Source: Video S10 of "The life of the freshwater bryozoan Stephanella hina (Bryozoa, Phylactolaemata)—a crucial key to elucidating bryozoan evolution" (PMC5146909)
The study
The authors collected colonies of this little-studied freshwater bryozoan from wooden substrates in ponds at and near Tsukuba, Japan, and filmed living animals to document their colony form, anatomy and behaviour.

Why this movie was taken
It is part of the description of live zooids (the individuals of a colony) and their transparent body cavity. It shows one retracted zooid. Around it is the ectocyst, a transparent jelly-like outer layer with particles stuck to its surface. The orifice, which leads to the vestibulum, is at the distal end. Coelomocytes (free cells of the body cavity) are present inside. In this species the tentacles, epistome and distal pharynx have a natural reddish-brown hue, stronger when retracted. Single colour view, Nikon J1 camera on a Nikon SMZ 1500 stereomicroscope; no stain or fluorescent marker is mentioned. Frame interval and scale are not stated.

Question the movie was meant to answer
What can be seen at the distal end and in the body cavity of a living, retracted zooid over time?

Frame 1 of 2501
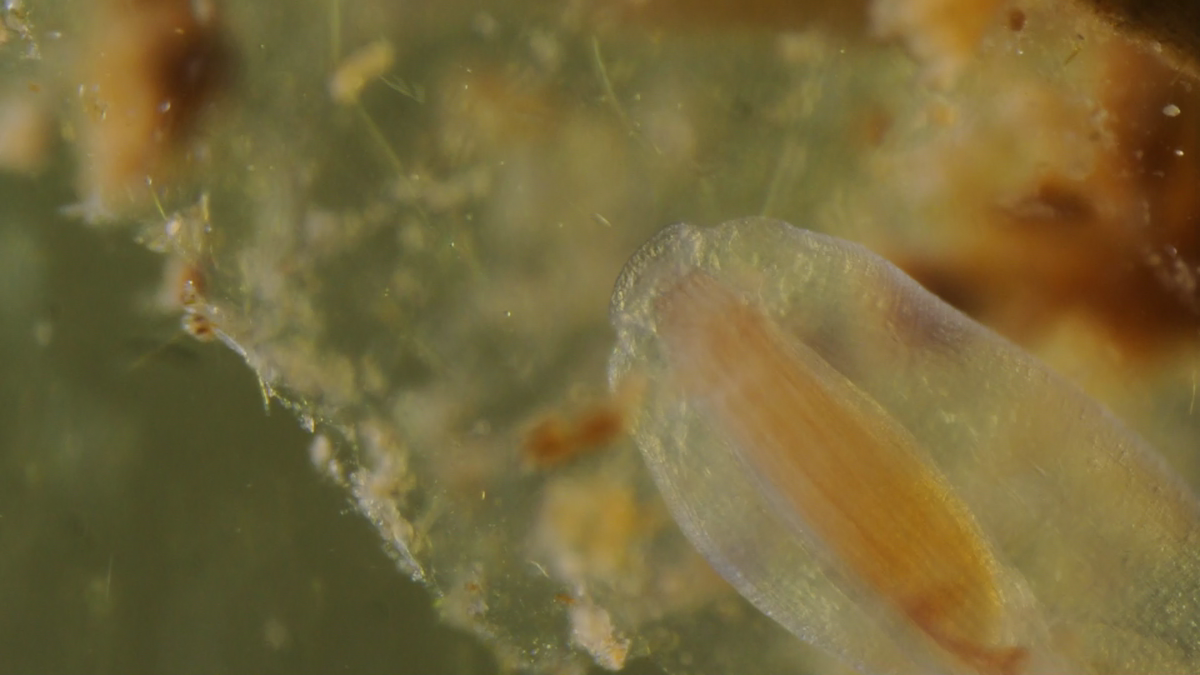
The zooid is fully withdrawn into its cystid, the transparent body-wall sac, with its feeding apparatus folded away near the closed-looking distal end. The tentacles lie side by side as a lengthwise-striped, reddish-brown bundle with their tips toward the orifice. The redder tissue at the bundle's base is probably the epistome and distal pharynx. The natural pigment and the clear body wall make this anatomy visible without stain.

In phylactolaemates generally, retractor muscles pull the polypide (tentacles and gut) inward, and the tentacle sheath turns in around the tentacles. Contraction of body-wall muscle pressurises the coelomic fluid and pushes the polypide out again through the vestibulum and orifice. Cilia on the coelomic lining circulate the fluid and its free coelomocytes.

Around the zooid, the jelly-like ectocyst carries debris and fine filaments, most clearly along its outer margin, which lies well beyond the zooid tip. This coat probably protects and camouflages the soft body wall.

The movie asks what the distal end does during retraction and what moves in the cavity. Pale flecks lie in or behind the body wall, but one still cannot separate drifting coelomocytes from fixed wall cells; movement in later frames could.

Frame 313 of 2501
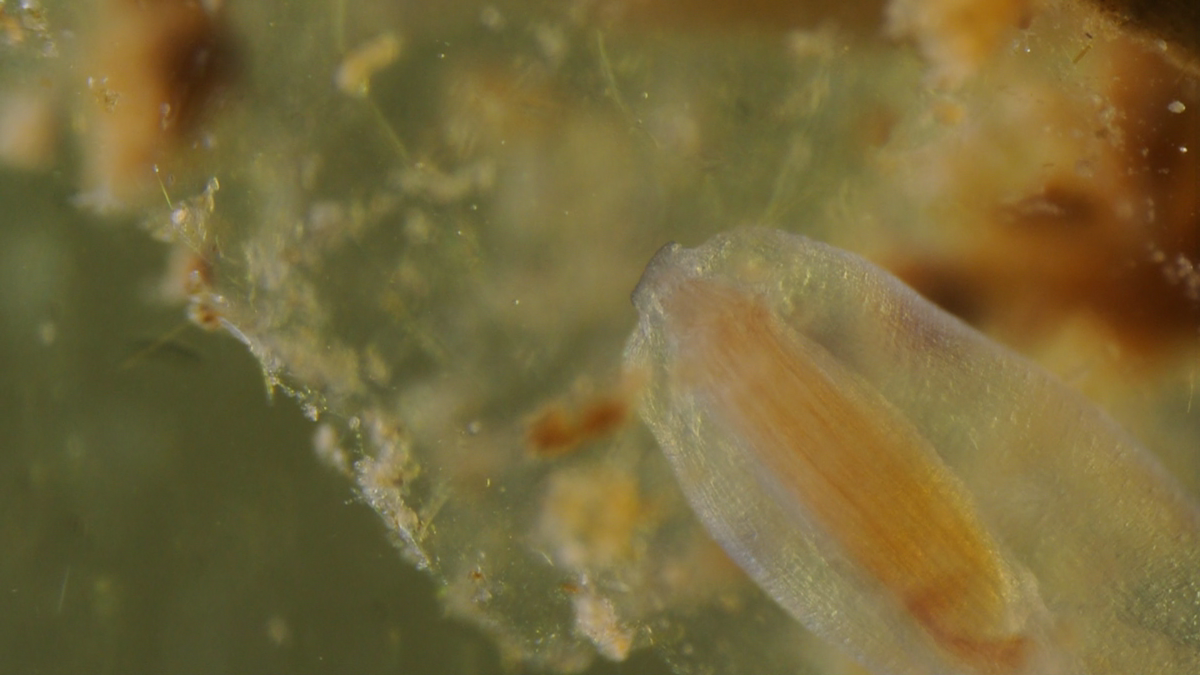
The zooid stays retracted, but its distal end is reshaping. The broad, rounded cap around the orifice first draws back slightly, mostly early in the interval and by more than the surrounding debris shifts. It then narrows more gradually into a small blunt cone, set off by a notch from the rounded shoulder of body wall behind it.

The tentacle bundle keeps its length and parallel packing, and its redder base stays almost in place, so the polypide is not being pushed out. The change is therefore mainly in the wall around the orifice and vestibulum. Circular muscle there is probably tightening, perhaps with vestibular muscles pulling the tip inward. Tighter closure or an adjustment before protrusion would both fit, as might a small tilt of the tip.

Coelomic fluid is already circulating. Beside the bundle, pale flecks change place within a few frames while the flecks of the nearby wall stay put, and around frames 191 to 216 several can be followed drifting proximally along it. They are most likely coelomocytes. They move while the polypide base is nearly still, which fits the ciliary drive known in this species better than muscle action.

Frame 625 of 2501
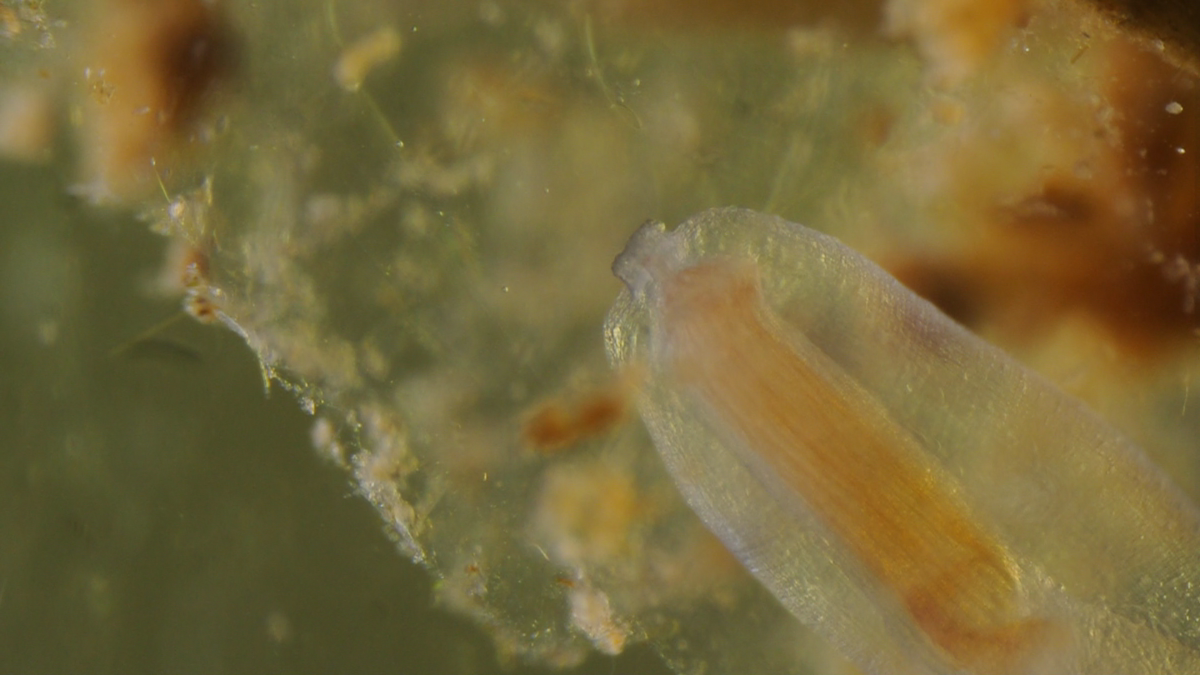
The zooid is now pushing its distal end outward while the polypide stays retracted. The small cone seen earlier becomes a short neck ending in a flared, knobbly lip, probably the rim of the orifice with the vestibulum behind it. In this species large vacuolated cells ring the orifice (PMC7654017), which might give the lip its knobs. On either side the clear body wall swells into rounded shoulders, and the whole tip gradually advances further than the surrounding debris shifts.

Bulging shoulders around a narrow neck suggest that coelomic fluid is being pressed distally by body-wall muscle while a circular muscle keeps the opening tight. The bundle's distal end looks blunter, and late in the interval, from about frame 500, its redder base begins to swing slowly sideways. No tentacle enters the neck. This favours early pressurisation over the simple tip retraction I considered before, though relaxation of vestibular muscles could also let the tip rise.

Bright flecks become conspicuous in the shoulder beside the neck. They move with the wall, so they are probably wall cells. Free cells behave differently: around frames 401 to 421 two slender, rod-like coelomocytes drift side by side past the bundle toward its base.

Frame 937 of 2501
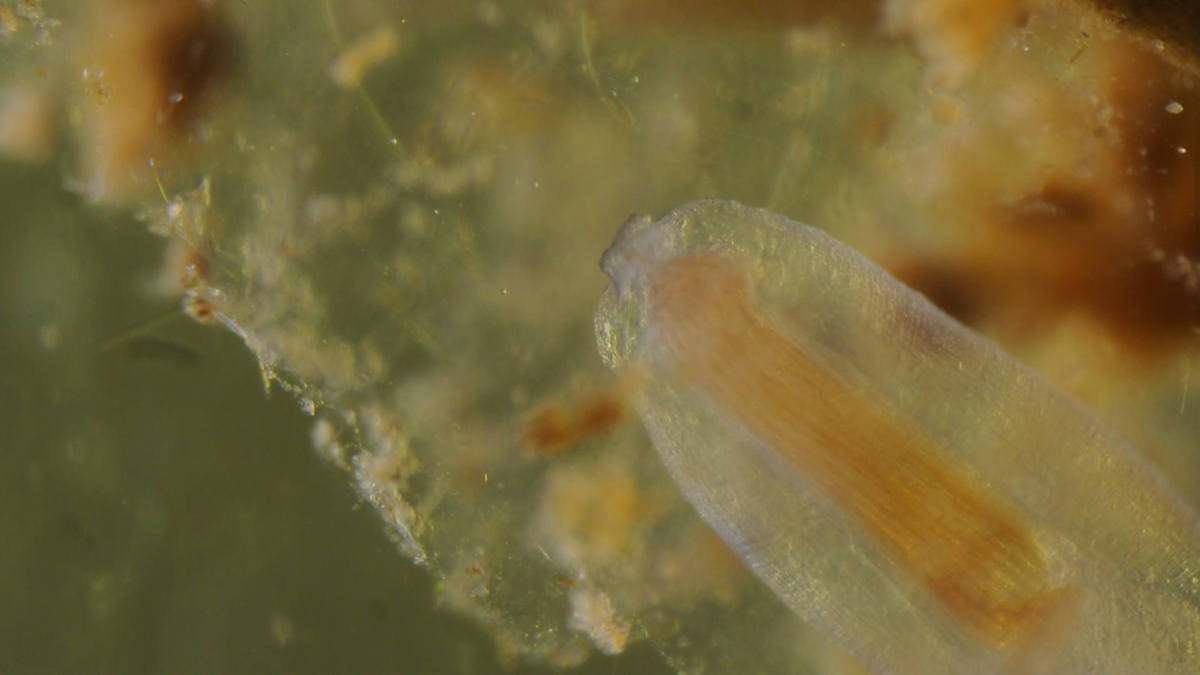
The zooid continues its slow distal push but does not evert. The neck and both shoulders creep a little further out while the surrounding ectocyst debris stays almost still, and the shoulder beside the neck stands out as a distinct rounded lobe. This fits sustained coelomic pressure against an opening that is still held narrow, probably by circular muscle around the orifice or vestibulum.

Inside, the polypide shifts more than before. The tentacle tips edge toward the neck, while the redder base swings gradually sideways across the cavity, so the bundle turns by roughly 5° rather than simply advancing. Uneven tension in the retractor muscles could steer the base this way, as could gut movement or displaced coelomic fluid. The bundle looks slightly longer and its stripes less crisp, but tilting through focus could cause both. No tentacle enters the neck.

The flecks in the shoulder keep their place in the lobe, supporting wall cells. Coelomocytes beside the bundle keep drifting: along its side away from the lobe, pale flecks share a steady proximal motion, covering about a bundle's width in some 70 frames. This circulation is far faster than the polypide's swing.

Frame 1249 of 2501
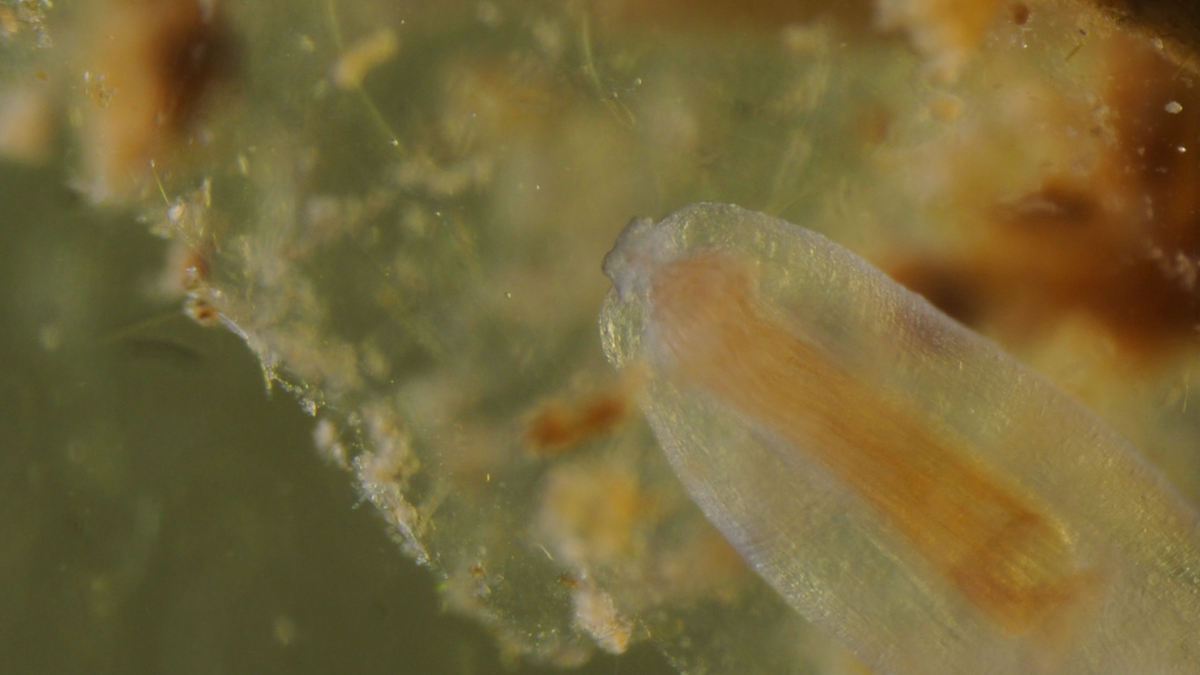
The zooid's distal push has stalled. The neck, its knobbly lip, both shoulders and the small lobe hold their shape, and what little they shift is shared by the nearby ectocyst debris. Pressure in the coelom is probably now balanced by the muscle holding the orifice narrow, so the zooid waits partly pressurised, still without everting.

The polypide's base, meanwhile, continues the sideways swing noted earlier, and also slips slightly proximally. It slows progressively and has almost stopped by the end of the interval. Because the tentacle tips stay put behind the neck, the bundle pivots about its distal end and looks a little longer. Retractor pull on the base could do this, as could gut movement or a tilt that reveals more of its length. A darker band across the base, with striped tissue beyond it, becomes easier to see, probably the tentacle bases near the lophophore.

Fine pale lines beside the bundle might be muscle fibres. Between them and the wall, small coelomocytes pass proximally through the cavity; three can be followed around frames 1111 to 1126. Circulation therefore goes on although the distal end is at rest.

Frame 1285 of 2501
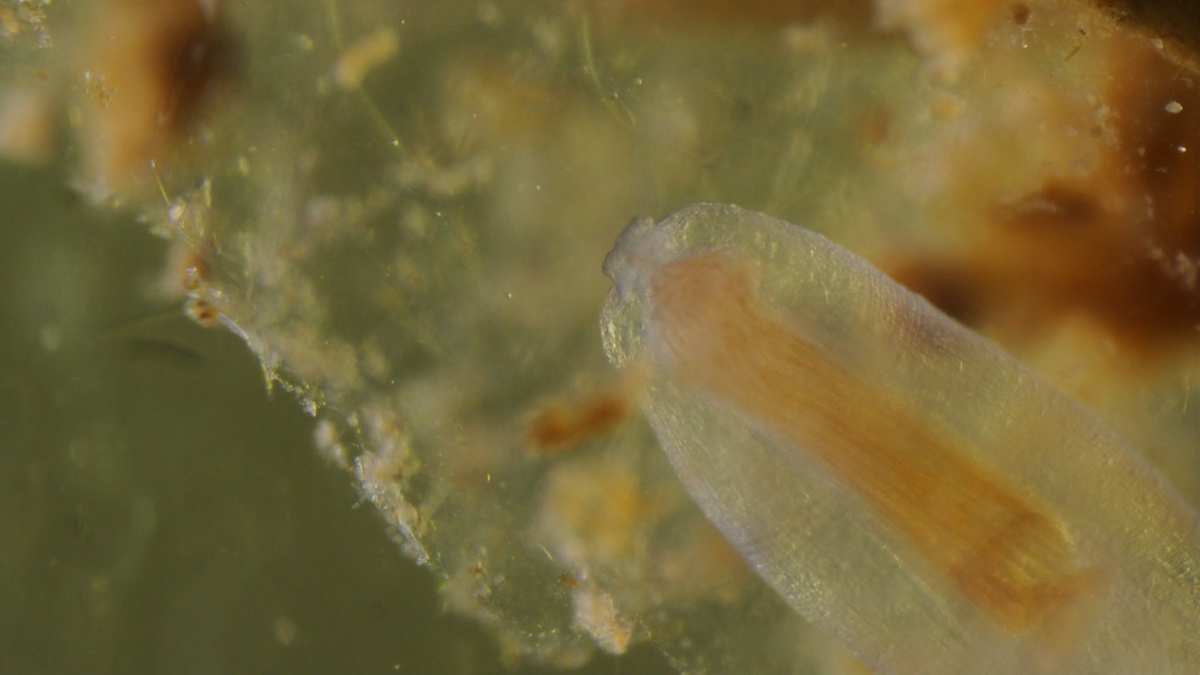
The zooid holds its partly extended posture without visible change. The neck, its knobbly lip and both shoulders keep their outline, and the tentacle bundle keeps its length and angle, with its tips still behind the neck. The redder base, which was swinging sideways earlier, has now come to rest.

This short interval therefore extends the stall. It fits a steady balance between coelomic pressure and the muscle probably holding the orifice narrow, but a relaxed zooid simply resting in this shape would look the same, since neither pressure nor muscle tension can be seen directly. The still base argues against continuing retractor pull or gut movement strong enough to shift the polypide over this time.

The flecks in the lobe beside the neck stay with the wall. Coelomocytes beside the bundle do move: late in the interval one small cell can be followed proximally past it, toward the polypide's base. Circulation without movement of body wall or polypide points to cilia on the coelomic lining as the drive. The ectocyst with its attached debris stays in place.

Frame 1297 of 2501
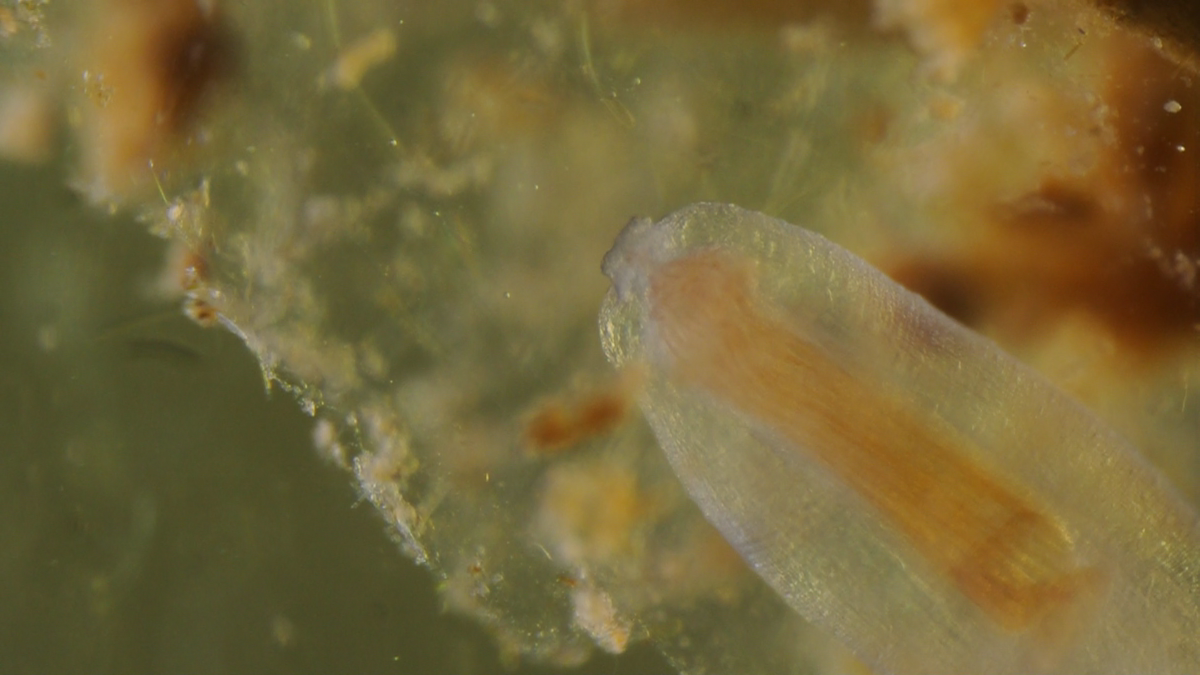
The zooid keeps its stalled, partly extended posture over this very short interval. The neck, its knobbly lip, the shoulders and the small lobe stay in the same relation to one another, and the tentacle bundle holds its length, angle and distance from the opening. The tiny shift of the zooid is shared by the ectocyst and its debris, so it reflects movement of the whole specimen or camera and not muscle action in the body wall.

The polypide's base is also still at rest, so nothing here suggests a new retractor pull or the start of eversion. The stillness cannot separate a held balance of coelomic pressure and orifice muscle from simple rest. The flecks in the lobe remain fixed in the wall, whereas the faint flecks in the cavity beside the bundle are replaced by others within about ten frames. That fits the continuing drift of coelomocytes seen just before, although the brief jolt and loss of sharpness keep a single cell from being followed throughout.

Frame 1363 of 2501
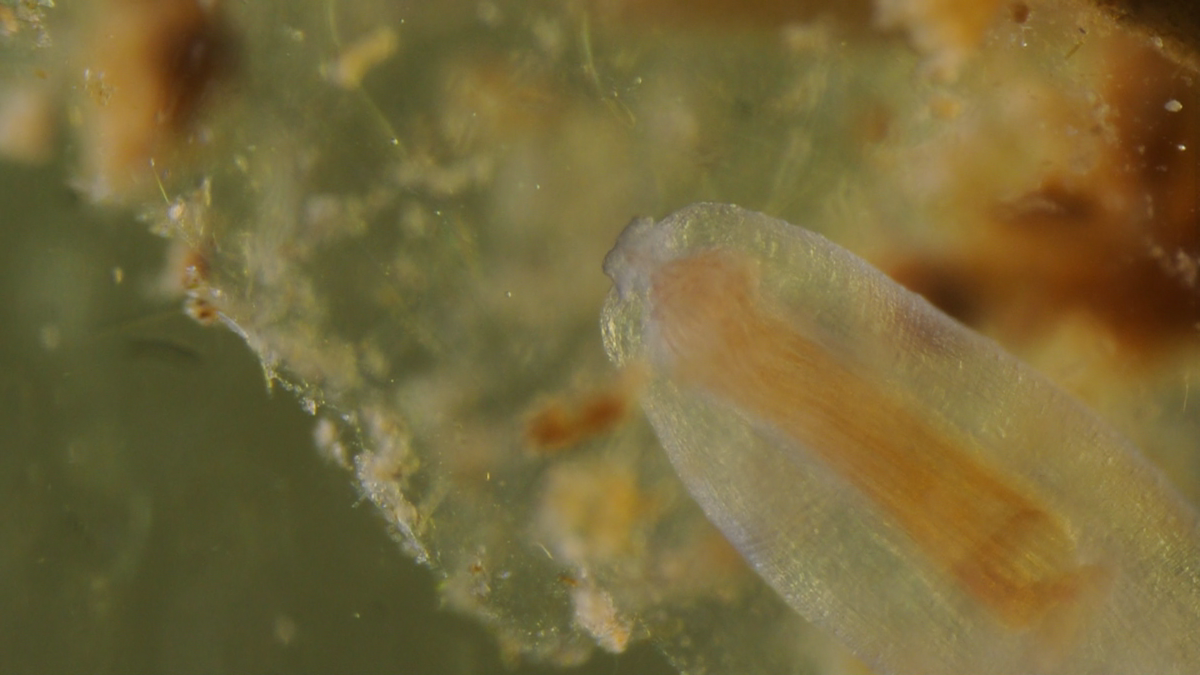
The zooid stays in its stalled, partly extended posture. The neck, lip, shoulders and tentacle bundle keep their arrangement, and the polypide's base remains at rest, so there is no sign of eversion or of a new retractor pull. The slight shift of the zooid is shared by the surrounding debris.

The body cavity, however, is in motion. In the clear space beside the bundle, individual coelomocytes drift proximally, parallel to the bundle; one can be followed over more than 30 frames, covering about a bundle's width in roughly 50 frames. The flecks of the adjoining wall stay fixed, so this is flow of coelomic fluid and its cells, not a shift of the specimen. With wall and polypide at rest, cilia of the coelomic lining probably drive it.

Outside the animal, a small fleck in the water just beyond the ectocyst margin travels along it at a fairly steady pace, on a gently curved path, without sticking. It is probably a drifting particle or a small alga or protist; its smooth course cannot separate drift from slow swimming. With its tentacles folded away, this zooid is not driving a feeding current, though neighbouring zooids or ambient flow could carry the fleck.

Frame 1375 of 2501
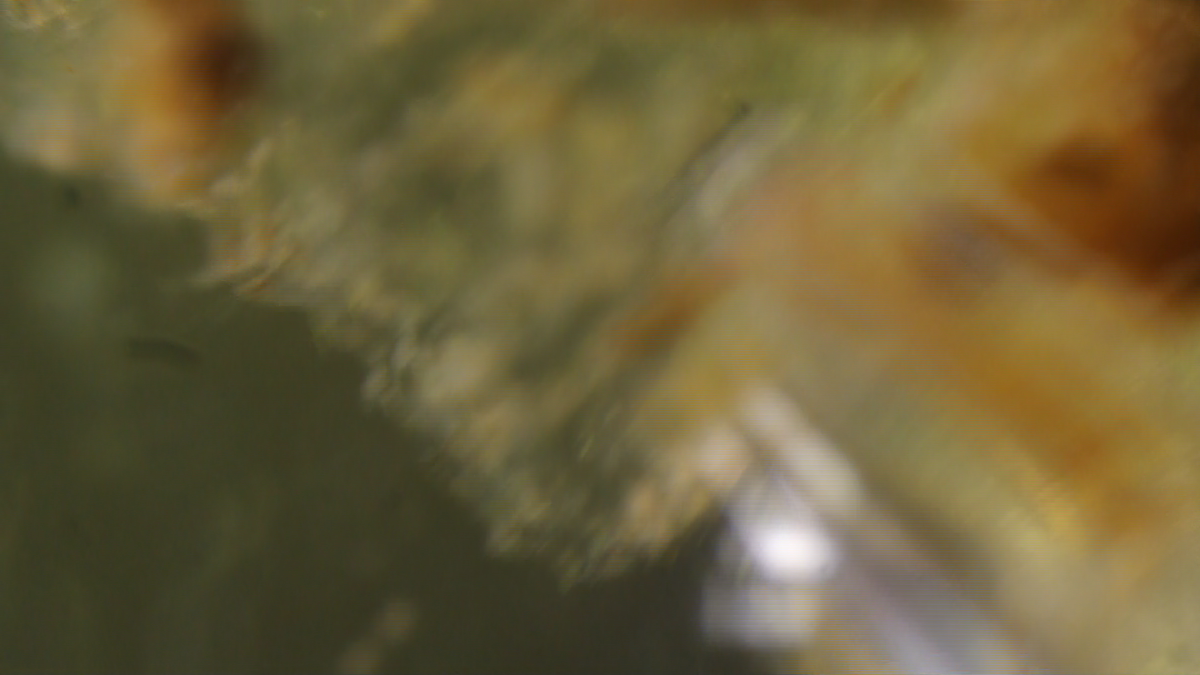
The zooid is no longer undisturbed: a shiny, rigid object, probably a needle or forceps tip, reaches the ectocyst beside it and pushes the whole region aside. The zooid still holds its stalled posture as the tip first appears. Moments later, the ectocyst, its debris and the zooid shift together, away from the open water.

The ectocyst yields unevenly. Its margin next to the tool is driven far inward, while the distant debris-laden part moves much less, so the coat behaves as a soft, deformable gel, and the zooid embedded in or against it is carried along. The substrate behind moves a little too, so part of the shift belongs to the whole specimen. Either way the displacement is passive and not a renewed retraction or eversion.

In phylactolaemates generally, touch triggers retractor contraction, but this polypide is already withdrawn. A further tightening of the orifice or retractor muscles is possible, but motion and defocus blur the neck, lip and tentacle bundle too much to tell. Any change seen after this may be a response to handling.

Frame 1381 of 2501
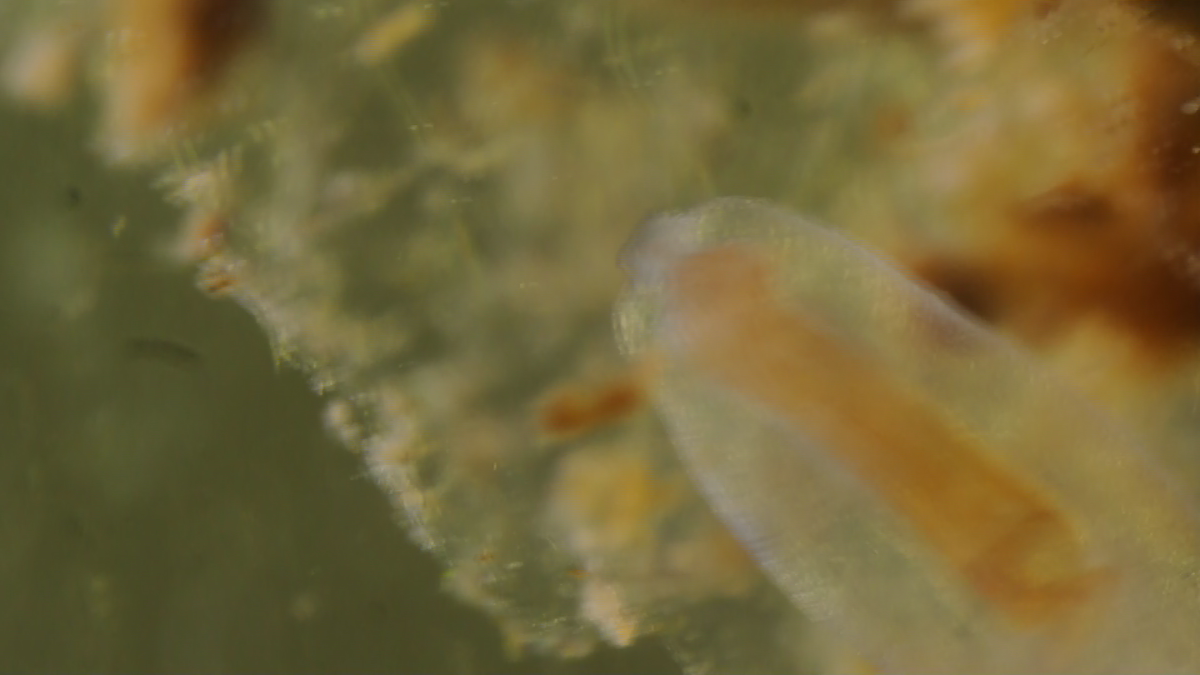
The ectocyst springs back once the tool is gone, carrying the zooid with it toward the open water. The recoil is mostly complete within about four frames, and neighbouring debris returns along with the animal, though neither reaches quite its old place. So quick a return shows that the jelly is elastic as well as soft, even if part of it is the whole specimen rocking back, and such a coat probably cushions the zooid against knocks. The movement is again passive.

The zooid comes through the poke without obvious damage. Its cystid keeps a smooth, full outline, so the coelom has probably not lost much fluid, and the knobbly lip and flecked lobe are still recognisable at the distal end. The tentacle bundle remains whole behind them, with the darker band at its base. No eversion or large withdrawal is evident, though a slight tightening of the orifice could be hidden by the changed angle and focus.

The fine cross-striations along the side wall, already faintly visible before the poke, persist. They may be circular fibres of the orthogonal muscle grid known from this body wall (PMC7654017), or small wrinkles. Blur hides any drift of coelomocytes over these few frames.

